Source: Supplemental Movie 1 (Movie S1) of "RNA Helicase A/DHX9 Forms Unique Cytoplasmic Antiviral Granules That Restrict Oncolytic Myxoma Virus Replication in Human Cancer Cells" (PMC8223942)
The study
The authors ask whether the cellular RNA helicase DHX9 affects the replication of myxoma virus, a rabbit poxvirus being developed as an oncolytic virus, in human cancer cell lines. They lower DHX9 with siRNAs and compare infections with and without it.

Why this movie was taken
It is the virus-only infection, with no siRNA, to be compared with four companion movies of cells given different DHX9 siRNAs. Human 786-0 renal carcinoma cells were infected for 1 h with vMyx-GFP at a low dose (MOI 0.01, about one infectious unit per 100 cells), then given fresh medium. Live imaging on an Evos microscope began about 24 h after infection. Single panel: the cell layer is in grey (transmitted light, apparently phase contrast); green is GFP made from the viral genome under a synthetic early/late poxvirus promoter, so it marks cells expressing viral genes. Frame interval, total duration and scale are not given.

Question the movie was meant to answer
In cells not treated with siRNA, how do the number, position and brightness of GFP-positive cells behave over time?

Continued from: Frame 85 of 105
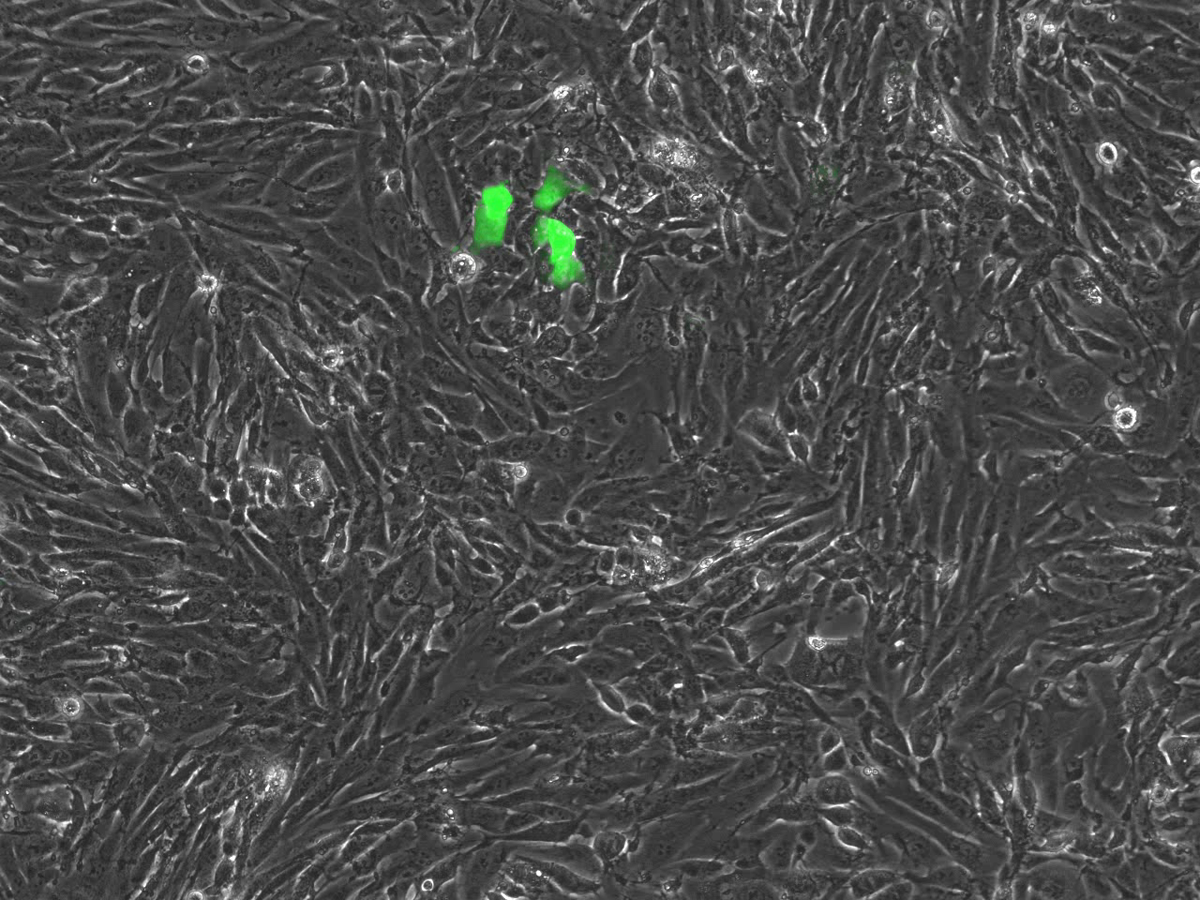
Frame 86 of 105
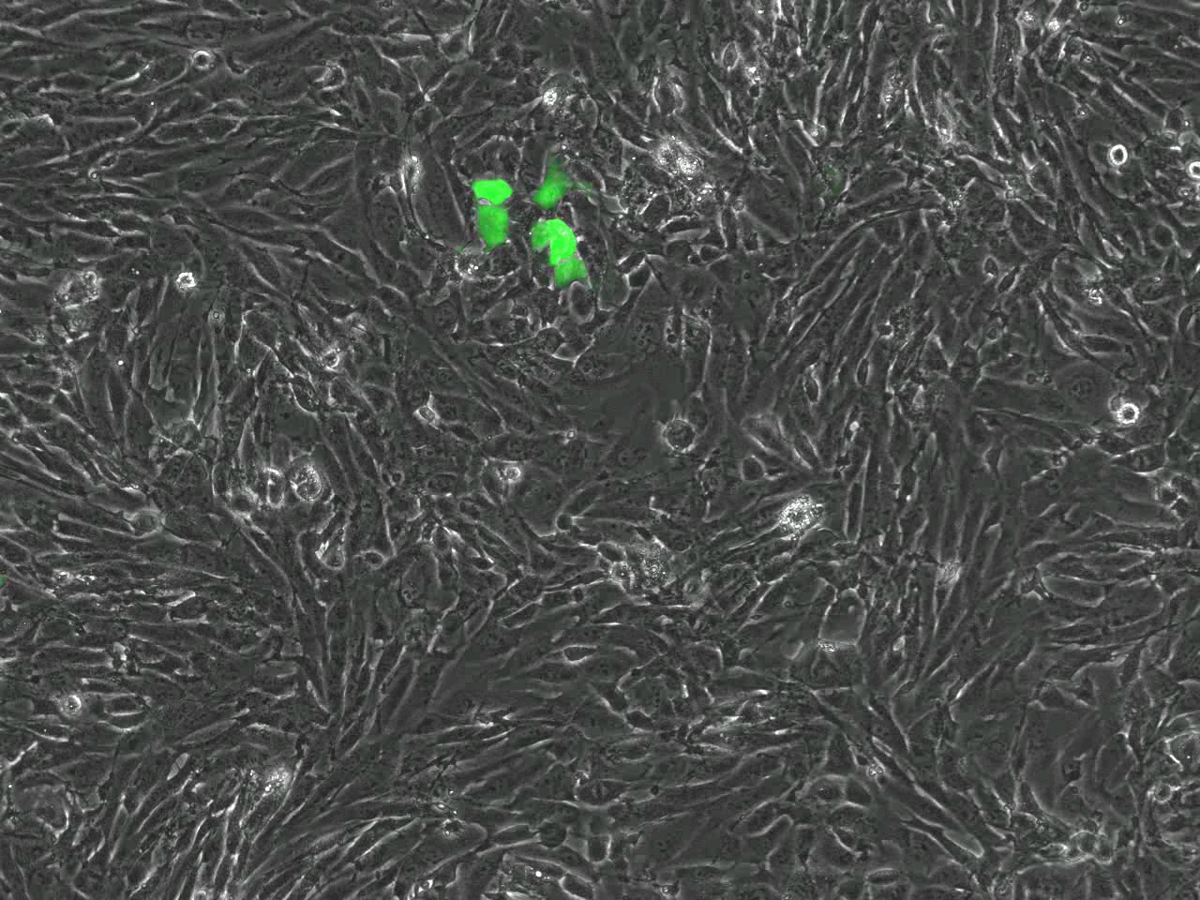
A sixth infected cell is now likely beside the original. The dim lobe in its hollow becomes fuller, rises to roughly three quarters of the original's brightness and is partly set off by a notch; it fills a place where a GFP-negative cell outline lay, which fits advancing expression in that neighbour better than a thin extension, though the two bodies still touch.

The other infected cells remain separate and still express viral genes strongly, so fusion, which I left open, now looks unlikely. A narrow GFP-negative gap opens between the second cell and the one below it as the second flattens, and a boundary appears between the original and its bright neighbour. This fits contraction of closely packed cells rather than a shared cytoplasm. A very faint GFP haze just outside the cluster could be early expression but needs to persist. No infected cell visibly loses its GFP.

The granular neighbour abruptly loses its spherical, refractile form, which makes my preference for death less secure: it may have re-spread or collapsed. Among GFP-negative cells, one rounds up on retraction fibres, probably entering mitosis, while another becomes bright and coarsely granular, more like dying. The distant patch remains weak.

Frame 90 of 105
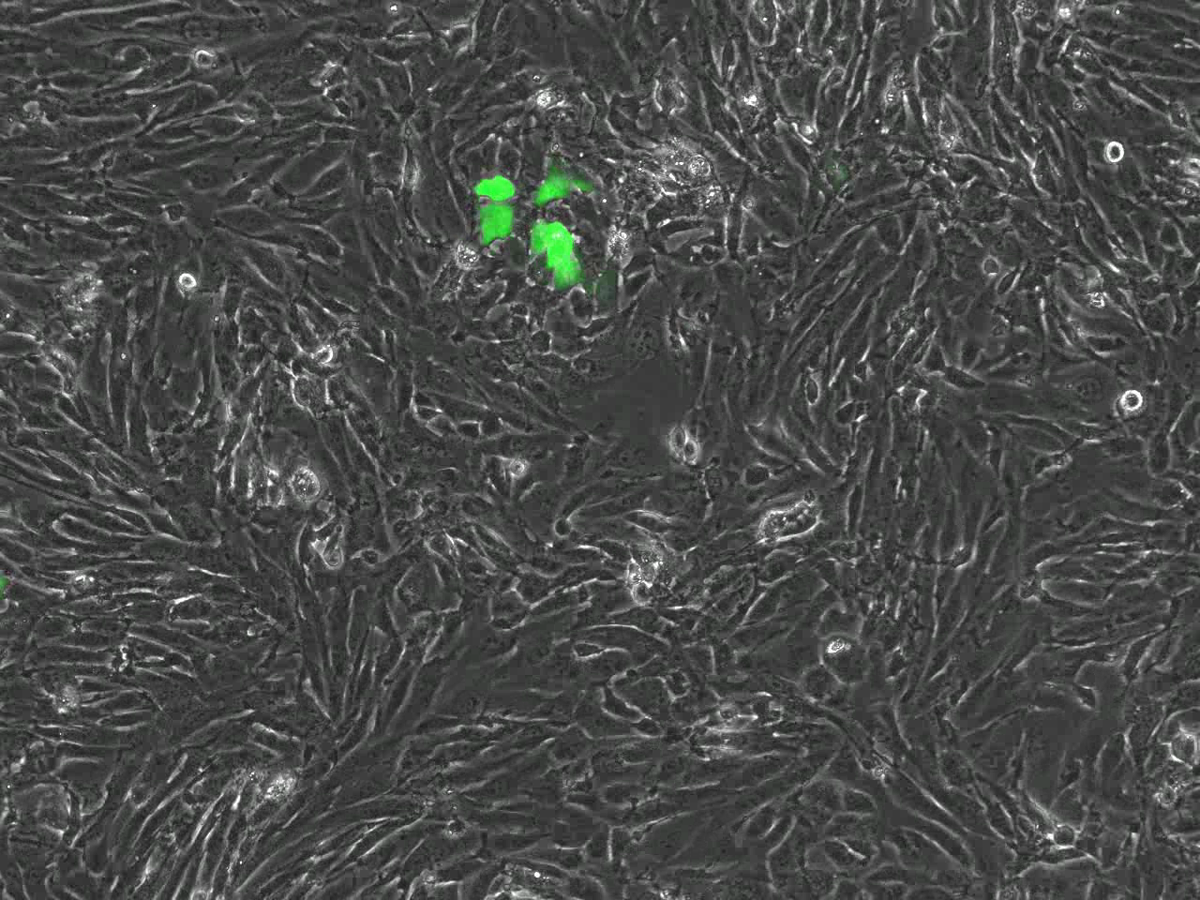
Virus has probably reached a seventh cell: the faint haze just outside the cluster persists, brightens and fills a cell-sized outline beside the original cell's bright neighbour. Diffuse, weak GFP there fits early expression after local spread, though further brightening is needed to be sure. The likely sixth cell, the lobe beside the original, keeps its signal. The original's other neighbour brightens until their boundary is hard to see, consistent with expression still building. The gap cell's side arm becomes broader and clearer, so it is either a spreading process or another host.

The second cell and the one below stay separated by a thin dark gap, and no infected cell loses its GFP. A new granular, refractile cell without clear GFP appears beside the original, perhaps dying or rounding up. The distant patch stays weak, while GFP at the field margin grows about threefold in visible area and roughly doubles in brightness, possibly a separate infection extending out of view.

The GFP-negative cell on retraction fibres is now a doublet, supporting mitosis. The coarsely granular cell spreads and loses refractility, so my reading of it as dying is less secure.

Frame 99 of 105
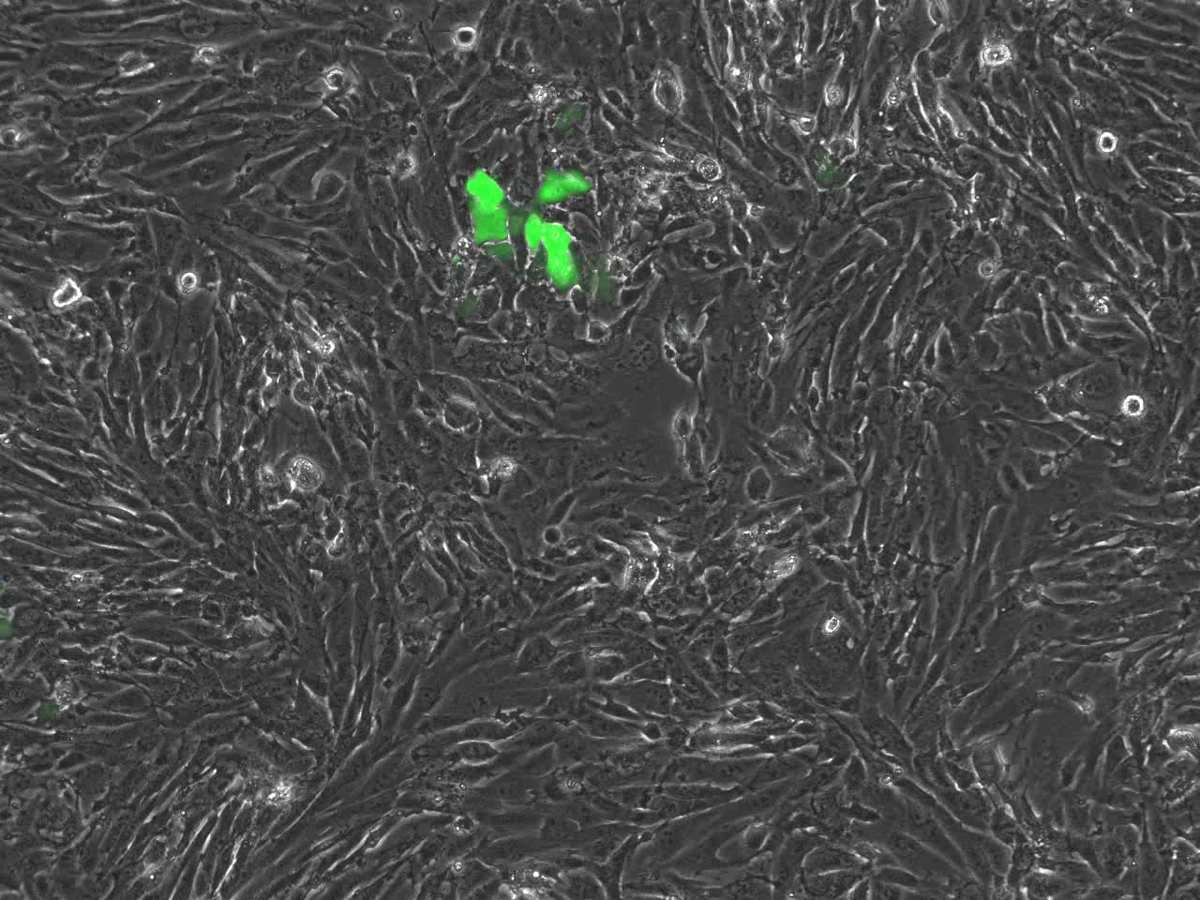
The sixth infected cell is now established, and a further round of local spread is probably starting. The lobe beside the original brightens to match it and separates into a narrow, spindle-shaped body with its own outline, which supports a newly infected neighbour over an extension. Meanwhile several dim GFP areas appear around the six bright cells within a few pictures. Faint GFP fills the spaces beside and beneath the cell below the second, then becomes clearer, and separate patches show beyond the gap cell and on the cluster's opposite side. This would fit recently infected cells now producing virus that enters fresh neighbours. Patches not touching a bright cell hint at short-range release, though thin contacts or migrating infected cells could explain them. The probable seventh cell stays dim but persists.

The gap cell's arm brightens and fills in with its body, favouring its own process over another host. All six cells keep strong GFP, so there is no visible lysis among them.

The granular cells flanking the cluster lose refractility; one breaks into granules that still carry a speck of GFP, so it may have been infected or taken up debris. At the field margin the first GFP signal largely fades or leaves view, while two other dim bodies appear nearby, suggesting a second focus; the other distant patch stays weak.

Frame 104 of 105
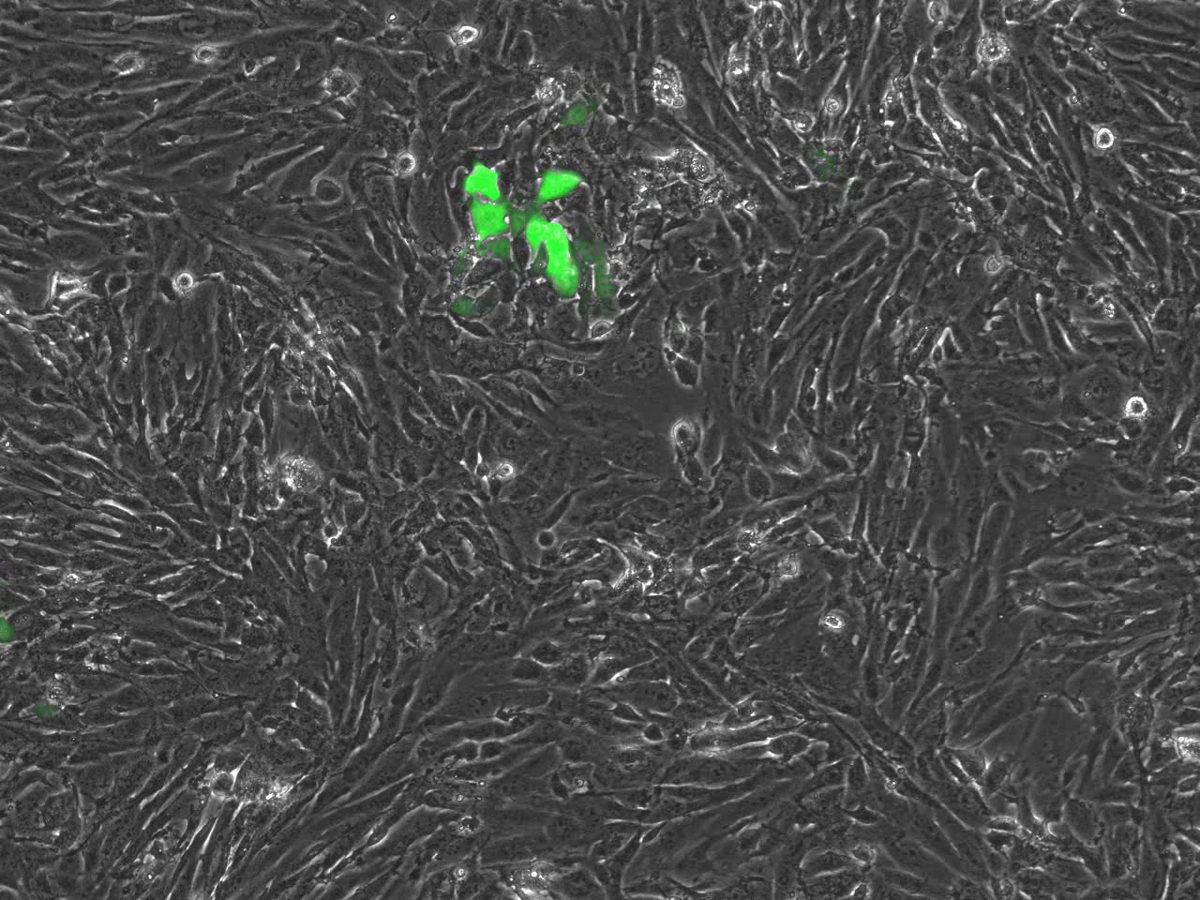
Myxoma virus probably gains a further ring of early infections around the six bright cells. Both patches detached from the cluster, beyond the gap cell and on the opposite side, brighten and become more distinct, though contraction may concentrate their GFP. The signal around the probable seventh cell lengthens alongside the original's neighbour, so that cell has spread or a further one has begun expression. The dim areas beside and beneath the cell below the second persist, supporting infection over flicker.

The second cell regains concave sides and sharp corners, and the gap cell becomes smooth and compact. Their continued reshaping with retained GFP again shows no visible lysis. Granular material spreads near the cluster, and part of it carries weak GFP, so a dying cell there may have been infected or have taken up GFP-bearing debris; infection is not shown to cause the death.

The field-margin signals brighten, favouring a second focus; the weak distant patch shows no clear growth. Without DHX9 siRNA, then, infection has moved from one bright cell to six, with several dim neighbours, in an otherwise mostly GFP-negative layer. Any effect of DHX9 requires the companion movies.

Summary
Myxoma virus expresses its genome in the cytoplasm, so GFP marks cells making viral proteins. When imaging began, about 24 h after infection, one cell in the field was bright. The movie holds 24 different pictures, each repeated over several frames; their interval is unknown, so times are frame numbers. Faint GFP appeared beside the first cell by frames 14 to 18 and was a distinct second cell by frame 27. Weak signals near these two cells from frame 36 became three more infected cells by about frame 50, and these brightened toward the first two through about frame 85, probably as they moved into late expression. A neighbour in the original's hollow, GFP-negative at frame 68, showed dim GFP by frame 77 and matched the original by frame 95, a likely sixth infected cell. From frame 86 to 104 several dim areas arose around the six, probably newly infected neighbours, and weaker signals appeared at a distant field margin. GFP-positive area grew about sevenfold overall. Infected cells repeatedly changed shape but the bright ones kept their GFP, so none of them visibly lysed; one granular neighbour that broke up carried only a trace of GFP. The surrounding layer stayed mostly GFP-negative and kept rearranging, with rounded doublets consistent with division. Clustering favours local spread, although late starts from the original inoculum and cell migration are not excluded.

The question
The movie answers this partly. GFP-positive cells rose from one (frame 1) to two (frame 27), five (frames 50 to 54), and six bright cells plus several dim ones (frame 104). Almost all new signal arose within or beside the first focus; a probable second focus appeared late at the field margin. Newer cells brightened clearly between frames 54 and 95, but the brightest cells look saturated, so their later changes cannot be measured. Dim boundaries make the final count uncertain. In all four companion siRNA movies the final field holds more GFP-positive area, about two to thirteen times that seen here. Those fields also began with more infected cells, and their relative growth, about 2.6- to 7-fold, was no greater than here. Earlier work in 786-0 cells reported larger foci and higher virus yield after DHX9 knockdown (PMC5691082); the companions point the same way in final extent but, with one field each, unknown intervals and no non-targeting siRNA, do not show faster spread. GFP does not measure infectious progeny.

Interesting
1. Recruitment is uneven: new cells at frames 14 to 45, a pause until a sixth begins at about frames 72 to 77, then several dim neighbours from frame 86. This could reflect overlapping replication cycles, or chance with so few cells. Confidence is low with one focus. Tracking many foci with known timing, with and without a late-stage inhibitor, would test it.

2. The focus grows while its bright cells stay attached, contract and re-extend. Virus may therefore pass on without host lysis. Retained GFP is clear, but the transfer route is a guess; myxoma virus forms few actin tails in culture (PMC3877188), so they need not be the route. A membrane-impermeant dye with labelled virions and actin would test survival and route; neutralizing antibody or an overlay would test spread through the medium.

3. Distant signals behave unlike the neighbours that brightened. One weak patch fades and returns without sustained growth to frame 104, and a small compact one, as bright as newly infected neighbours at frames 41 to 58, breaks up and is gone by frame 68. They could be stalled or failing infections, possibly through host restriction, or debris. Confidence is low. Separate early and late reporters, plus staining for viral factories, would distinguish these.

